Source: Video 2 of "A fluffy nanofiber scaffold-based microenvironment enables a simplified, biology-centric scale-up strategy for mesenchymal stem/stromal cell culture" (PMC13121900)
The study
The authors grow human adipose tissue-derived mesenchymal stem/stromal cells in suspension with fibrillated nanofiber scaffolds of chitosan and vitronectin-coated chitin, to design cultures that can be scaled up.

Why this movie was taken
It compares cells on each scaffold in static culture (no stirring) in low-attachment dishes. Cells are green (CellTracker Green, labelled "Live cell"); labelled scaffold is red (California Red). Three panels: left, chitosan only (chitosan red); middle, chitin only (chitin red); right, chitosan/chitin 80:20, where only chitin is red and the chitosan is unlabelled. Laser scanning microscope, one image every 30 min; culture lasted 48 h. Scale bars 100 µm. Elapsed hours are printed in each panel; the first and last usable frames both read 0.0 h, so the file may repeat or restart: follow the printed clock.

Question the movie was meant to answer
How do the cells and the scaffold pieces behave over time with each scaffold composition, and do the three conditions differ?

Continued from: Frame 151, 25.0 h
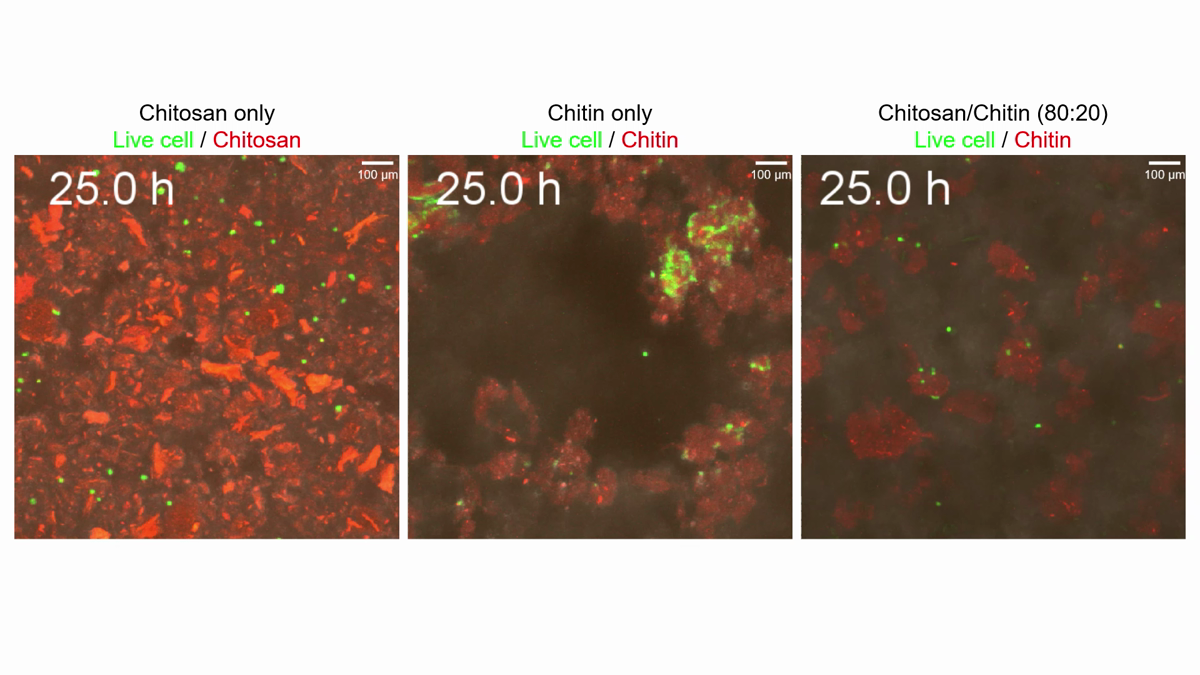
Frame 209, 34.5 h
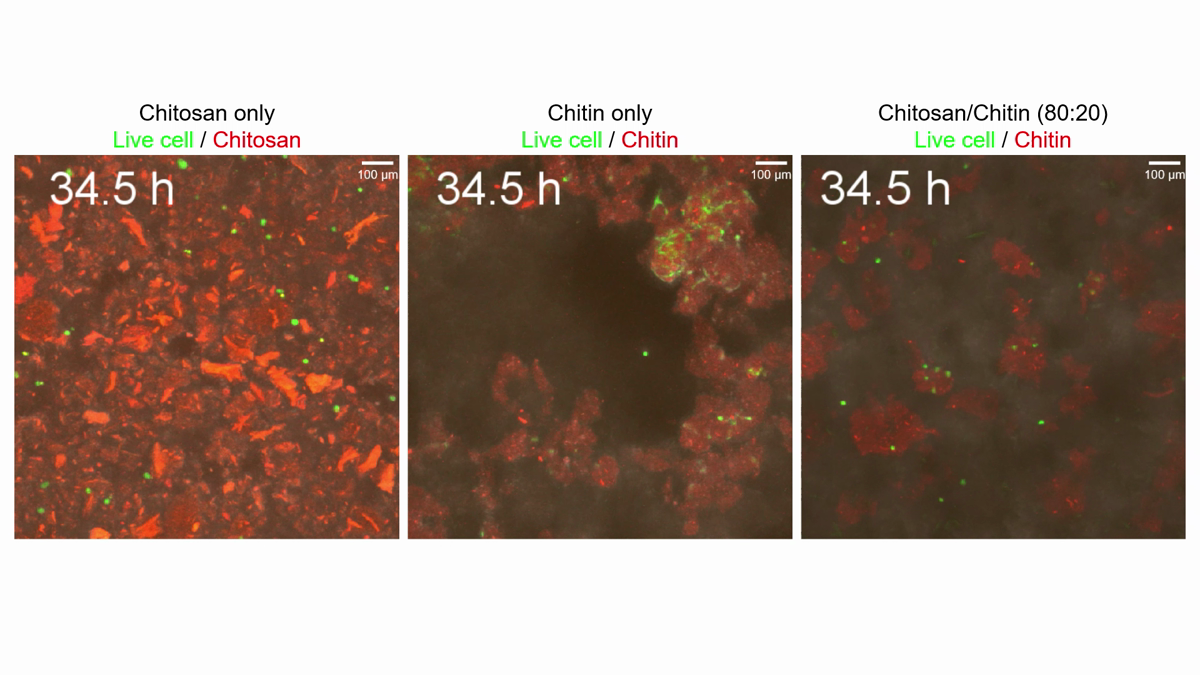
The stromal cells on vitronectin-coated chitin are now spreading through and around it, turning two neighbouring masses into one cell-chitin composite. The denser mass loosens by 28 h into a basket of thin strands around chitin, and strands bridge the space between the two. By 33–34.5 h, one branched cell reaches beyond their margin, and cells on a lower floc form a line. Integrin adhesions with actin-driven protrusion fit these shapes better than passive trapping. The weaker, more dispersed CellTracker signal probably reflects thinner cells, though dye loss, dilution or focus could contribute.

The masses' centres hardly approach one another, so this interval supports spreading and bridging more than contraction. Their upward shift is largely shared with the chitin bed, while the lone round cell stays still. Chitin filling in beside them could be gathering, but settling or focus change could look the same.

In the mixture, cells on chitin also become active. The edge cell of the small group leaves the lower margin between 26 and 30 h and appears farther round it, probably crawling along the chitin; by 34 h the piece carries an extra cell. A small neighbouring piece goes from one cell to about three. On chitosan, cells remain mostly round and single, and some relocate.

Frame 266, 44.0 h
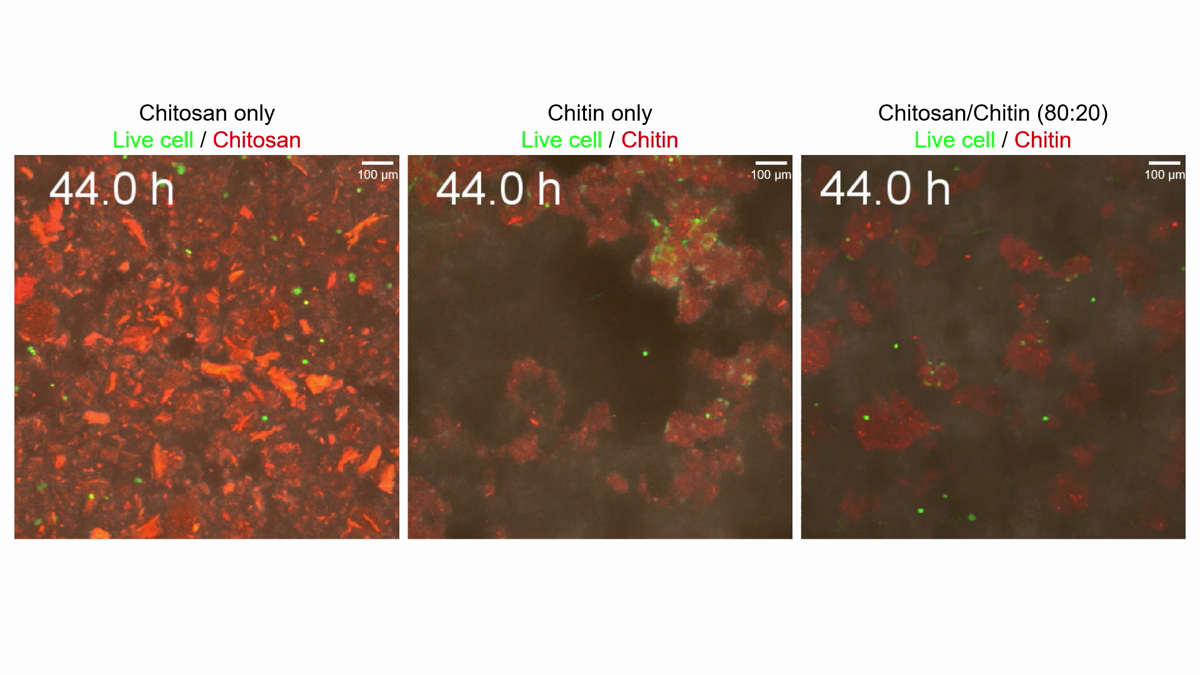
The stromal cells on vitronectin-coated chitin keep their joined composite while it begins to reshape; contraction is not clear. From about 39 h strands near its centre look more crowded, chitin beside it forms a tighter lobe, and the link to the lower flocs opens into a gap. Actomyosin pulling fibres inward through integrin adhesions would do this. However, labelled chitin fades across the whole field by about a fifth between 38 and 44 h, more than in the composite itself, and the horseshoe-shaped floc, with few visible cells, nearly closes. Bed movement through the focal plane, settling or fluid therefore contributes. On the lower floc, the line of cells repeatedly shortens and re-forms as the floc shifts, suggesting active shape change.

The mixture now gives the clearer sign of traction. On the small group's piece, cells stretch along the margin, up to about 40–50 µm at 36–42 h, as spreading cells do. A small neighbouring piece carrying about three cells holds its place until 43.0 h, then swings across and touches a larger piece by 44.0 h, while pieces with few visible cells stay still. Cells bridging the two could haul it, though the swing is abrupt and fluid could help. On chitosan, fewer cells are visible; most stay round among flakes that hardly move.

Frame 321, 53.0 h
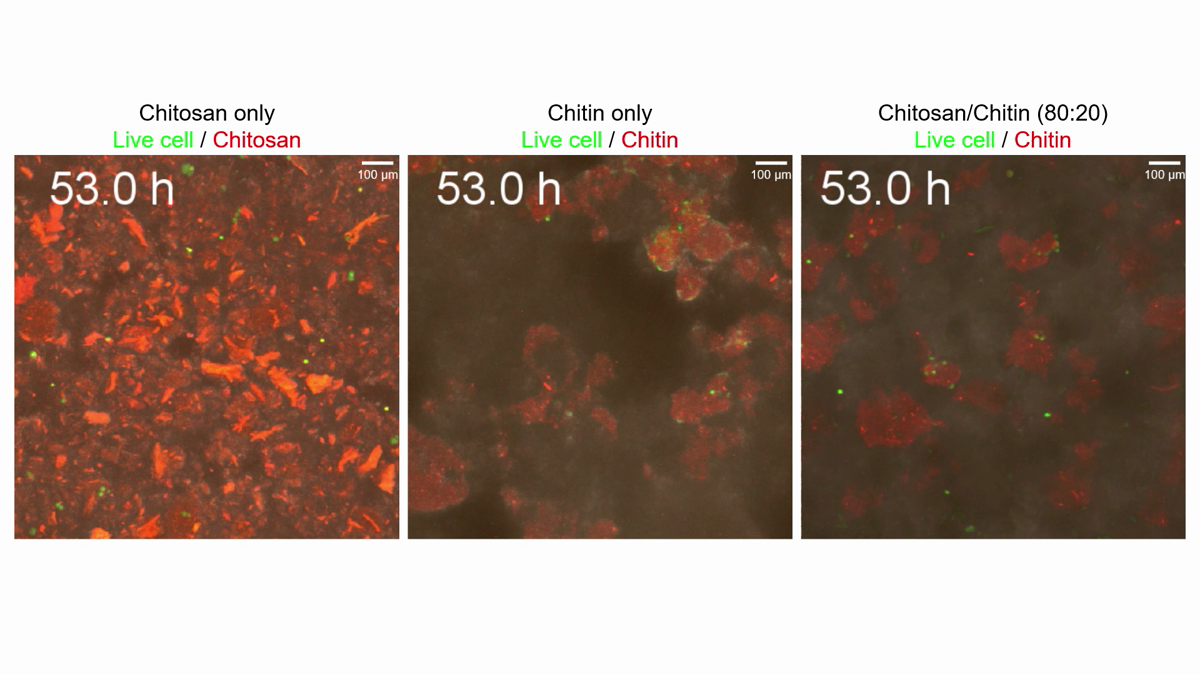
The stromal cells on vitronectin-coated chitin are probably moulding the joined composite into rounded lobes. Its frayed chitin margins become smooth and clefts separate the lobes, while CellTracker shifts from a bright branched mesh to thin arcs along their surfaces. Cells spread over a floc and contracting through integrin-linked actomyosin would act like a tightening skin, minimising its surface. The rounding builds up while the composite's visible area stays nearly steady from 46 to 50 h, so it is a change of shape more than of size. The sudden loss of about a quarter of that area between 51 and 53 h accompanies a small bed shift and weaker chitin in neighbouring flocs too, so it probably reflects parts leaving the focal plane. Dye loss or focus could also hide cells, and a large smooth floc at the field edge shows few cells, so rounding is not conclusive by itself.

In the mixture, the two chitin pieces that had just met fold into one compact body: their joint span falls from about 350 to 175 µm between 44 and 48 h, with dim cells along the junction and outer edge. Pieces with few visible cells do not move, so local cell-driven gathering is likely. The small group holds its piece. Chitosan flakes scarcely move; most visible cells stay round, and some change place.

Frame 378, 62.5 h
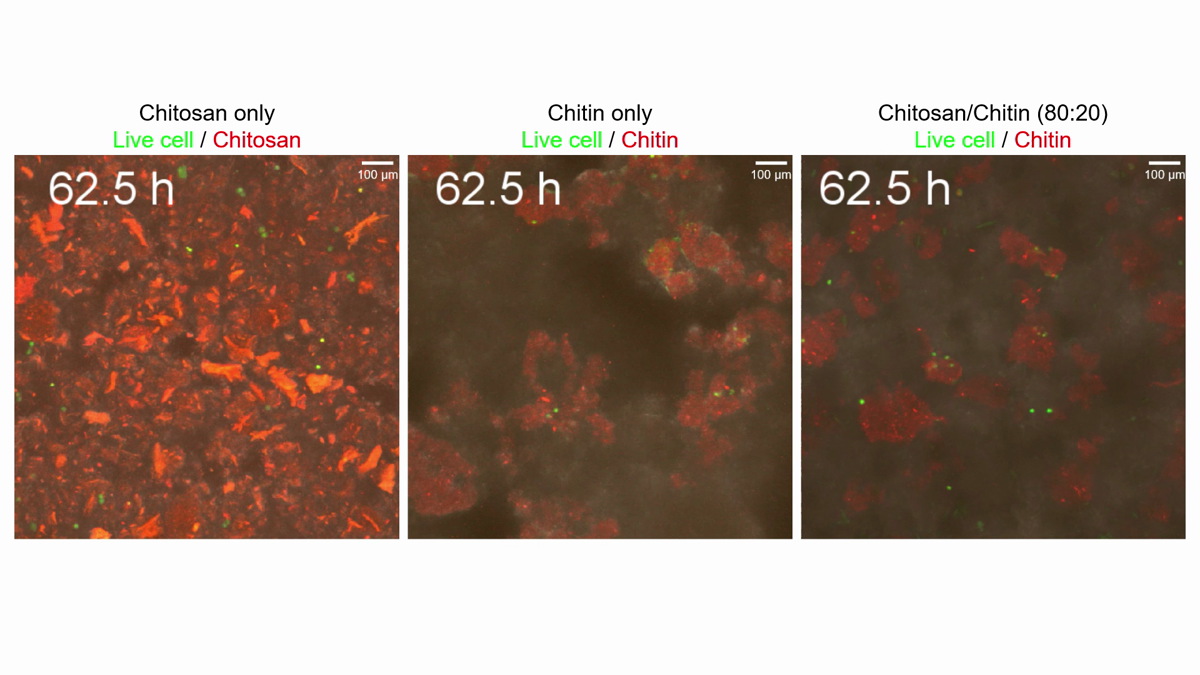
The stromal cells on vitronectin-coated chitin keep rearranging the upper composite, but overall contraction cannot be shown. Its lower lobe, which jutted into the gap, tucks against its neighbours by 61 h, leaving three closely packed lobes with thin CellTracker arcs along their borders. Cells stretched across the clefts and pulling through actomyosin would hold the lobes this way. Both CellTracker and the composite's visible chitin rebound until about 57.5 h, then weaken together, so the composite is moving through the focal plane; neither the fading nor the smaller outline shows cell death or shrinkage.

The cell-bearing lower floc loses its smooth outline and links with looser chitin, although cells remain on it. The ring, with few visible cells, also opens into a horseshoe, so shape change here does not always track cells.

In the mixture, the small group still holds its piece. The folded pair opens like a hinge between 57 and 60 h, its span growing from roughly 210 to 250 µm, but the two pieces never part, and dim cells lie along the junction and edges. The gathering is therefore reversible, as expected if tension varies or cells move, though tilting is possible. On chitosan, visible cells remain mostly round among nearly immobile flakes.

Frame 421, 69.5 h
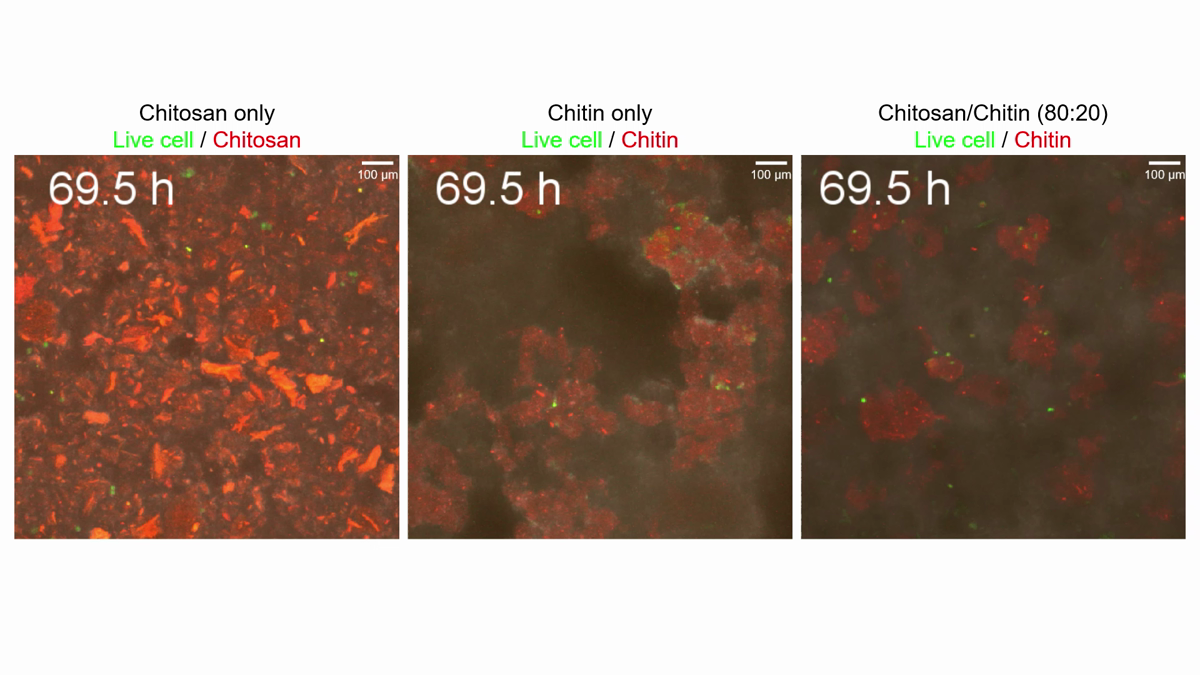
The stromal cells on vitronectin-coated chitin still line the upper composite, but the chitin now joining it is probably settling or entering focus more than being pulled in. The clefts between its three lobes fill by about 66 h while the outer margin barely moves, and thin CellTracker arcs persist along that margin. Integrin-linked tension could hold this shape. However, chitin with few visible cells fills in too, and between 68 and 69.5 h new pieces appear abruptly in several places, including a bridge toward the lower flocs. Actomyosin contraction would more likely be gradual and centred on cells.

The mixture gives better evidence of local gathering: the hinged pair folds shut again, its span shrinking from roughly 250 to 175 µm between 63 and 64.5 h, and stays near 185 µm through 69.5 h. Dim, stretched cells lie along the closing junction and edge, where contractile cells would need to be, although rotation of one piece could also shorten the outline. The small group still holds its separate piece. Chitosan flakes do not move; few of their cells remain bright enough to follow, and somewhat over half of those keep their place over each half hour.

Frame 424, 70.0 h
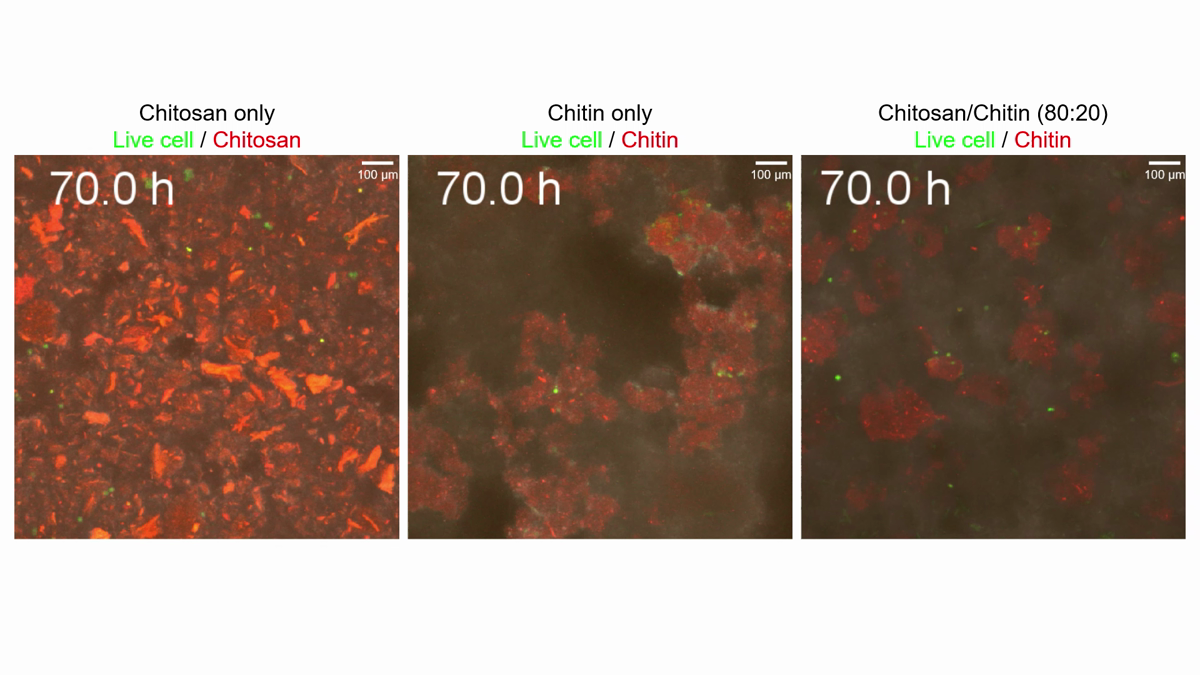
The stromal cells on vitronectin-coated chitin are being carried with their scaffold, with no new contraction evident within the field. The whole chitin bed shifts about 40–45 µm in one direction, and the upper composite, lower flocs and cells on each move by nearly the same amount with their spacing kept. Such uniform displacement points to bulk sliding, fluid, field drift or a pull from outside the view, because local actomyosin traction would draw neighbouring flocs toward one another. The cells along the composite margin keep their places, so retention persists late in culture, although integrin adhesion and entanglement cannot be separated here. The bridge toward the lower flocs survives the shift, so those pieces now behave as one mechanically connected or jointly carried bed.

In the mixture, the small group holds its piece and the folded pair keeps its shape while the chitin stays still. One bright round cell leaves the margin of a different, larger chitin piece, relocating about 100 µm, so it was not anchored there. Chitosan flakes and most of their visible cells do not visibly change.

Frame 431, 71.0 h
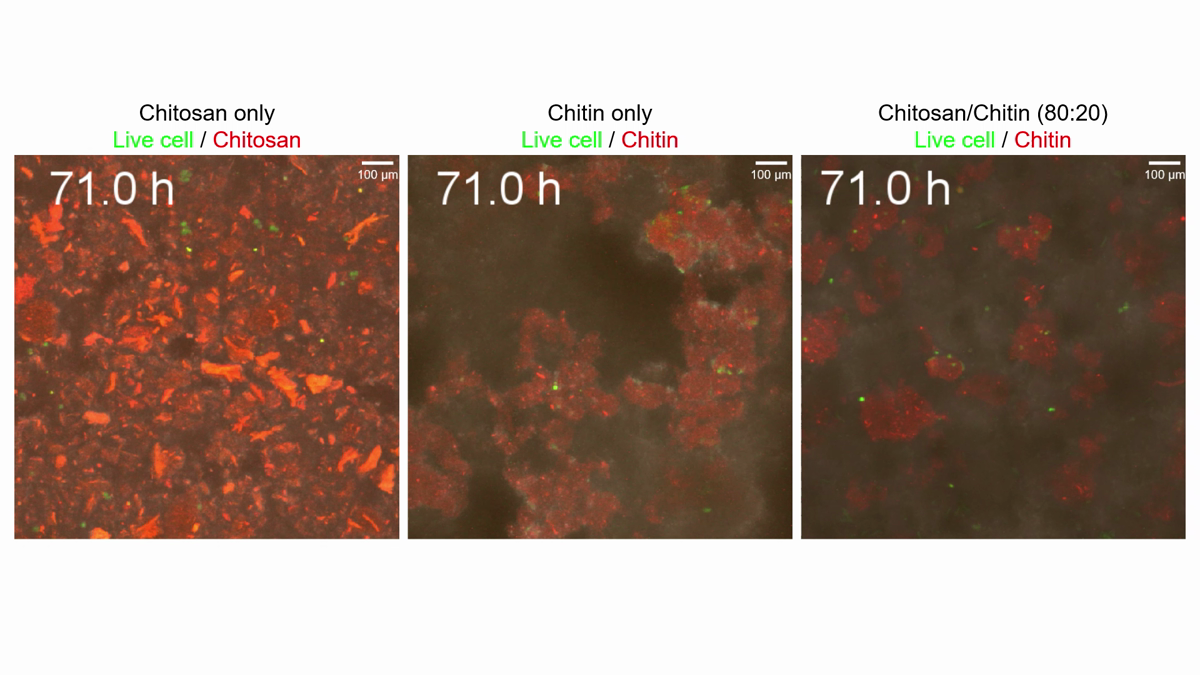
The free stromal cells in the mixture keep moving between supports that barely change. The bright cell that had left the largest chitin piece travels about 100 µm back toward it over the hour, in two similar steps of roughly 50 µm, and is again at that piece's margin. The chitin and the small cell group stay put, so this is not bed drift. The pace is high for stromal-cell crawling, the cell still looks round, and it retraces the line it left by, so fluid rocking it to and fro is more likely than directed migration. It may touch vitronectin each time, but touching the edge is not yet adhesion. Near the opposite side, other cells also change place or leave view.

In the chitin-only culture, the bed is nearly at rest after its shift. Cells on the composite and lower floc hold position with no measurable contraction, consistent with retention or a tension balance. The CellTracker spot emerging over the blurred floc is probably a cell arriving or entering focus. Chitosan and its visible cells hardly change.

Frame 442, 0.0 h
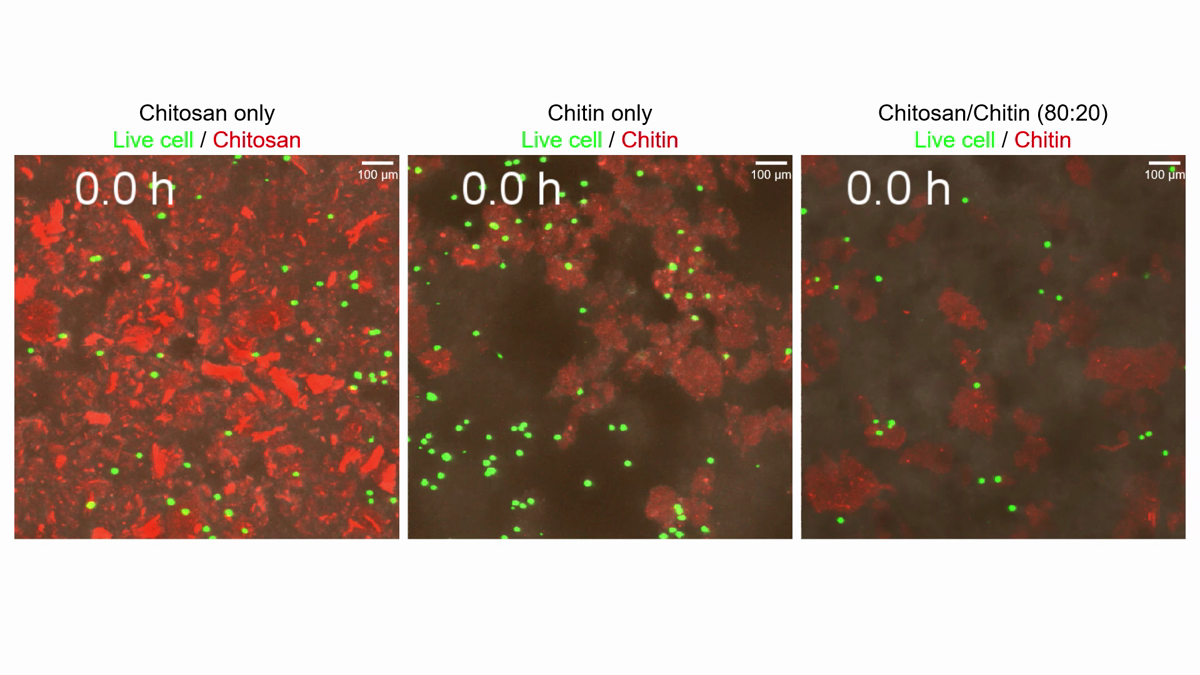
The freshly seeded state returns because the playback restarts: the stromal cells have not detached and rounded up again. The chitosan and mixture panels restart after 72.0 h, one time point before chitin-only, which runs to 72.5 h. Until then, the chitin-only cells hold their places on the composite and lower flocs, riding a further bed shift of roughly 35 µm without clear contraction. In the mixture, the same bright round cell again leaves the chitin margin by about 100 µm within 30 min, so its contact at 71.0 h was not firm adhesion.

Seen against the start, the conditions differ. On vitronectin-coated chitin, scattered round cells and flocs became a joined cell-chitin composite, consistent with integrin grip and traction, aided by settling and drift. Chitosan flakes hardly moved, and their cells were retained only in part, without visible traction. The mixture's chitin drifted about 290 µm as a whole; cells on its pieces were held and some spread, and one cell-bearing piece joined its neighbour, so gathering was real but local. Sparser seeding there limits the comparison. CellTracker faded everywhere, which cannot separate dye loss or dilution from cell death.

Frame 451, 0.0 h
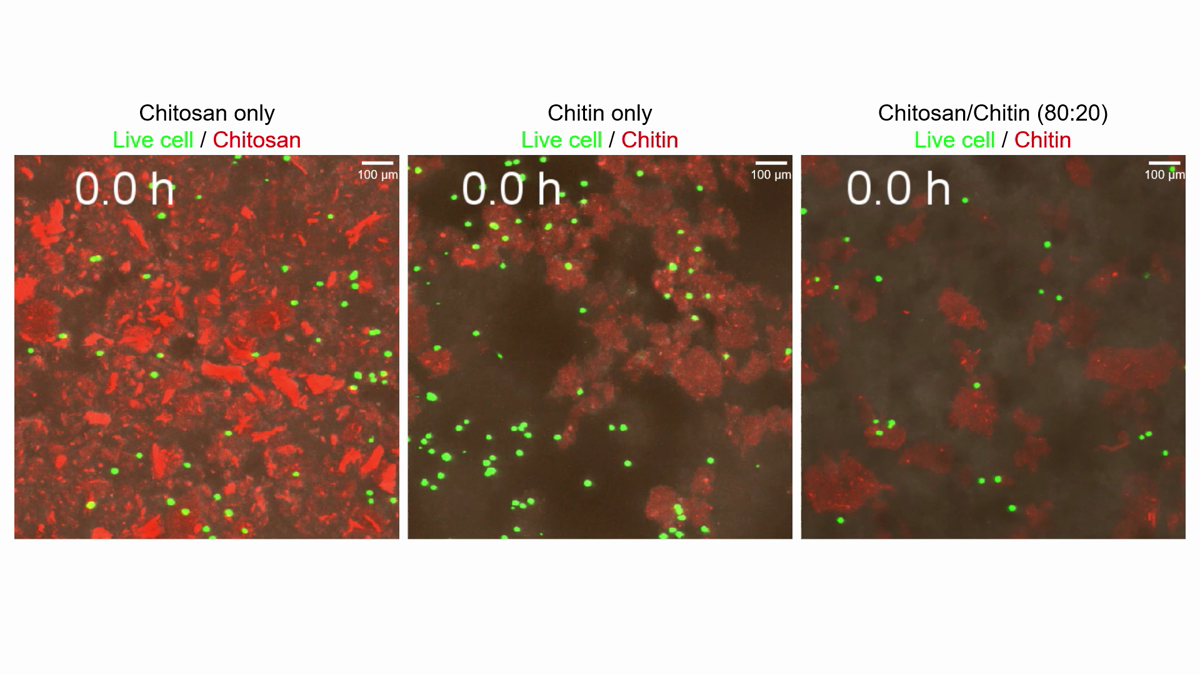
The stromal cells do not change over this interval: every cell and scaffold piece keeps its place and shape in all three conditions. The printed clock still reads 0.0 h, so this is the same seeded state held at the restart, and no culture time has passed. The stillness therefore says nothing about adhesion.

The starting state does help in reading the mixture. Its small group of about four round cells already lies over one chitin piece, so its core was retained from seeding, while the stretched cell at that piece's edge is absent here and must have been captured during culture. The neighbouring pieces that later joined also start well apart. Likewise, many chitin-only cells start in the gap as separate bodies, so the later clumps and the cell-chitin composite must have arisen during culture, probably through collision, cell-cell adhesion and then integrin grip on vitronectin.

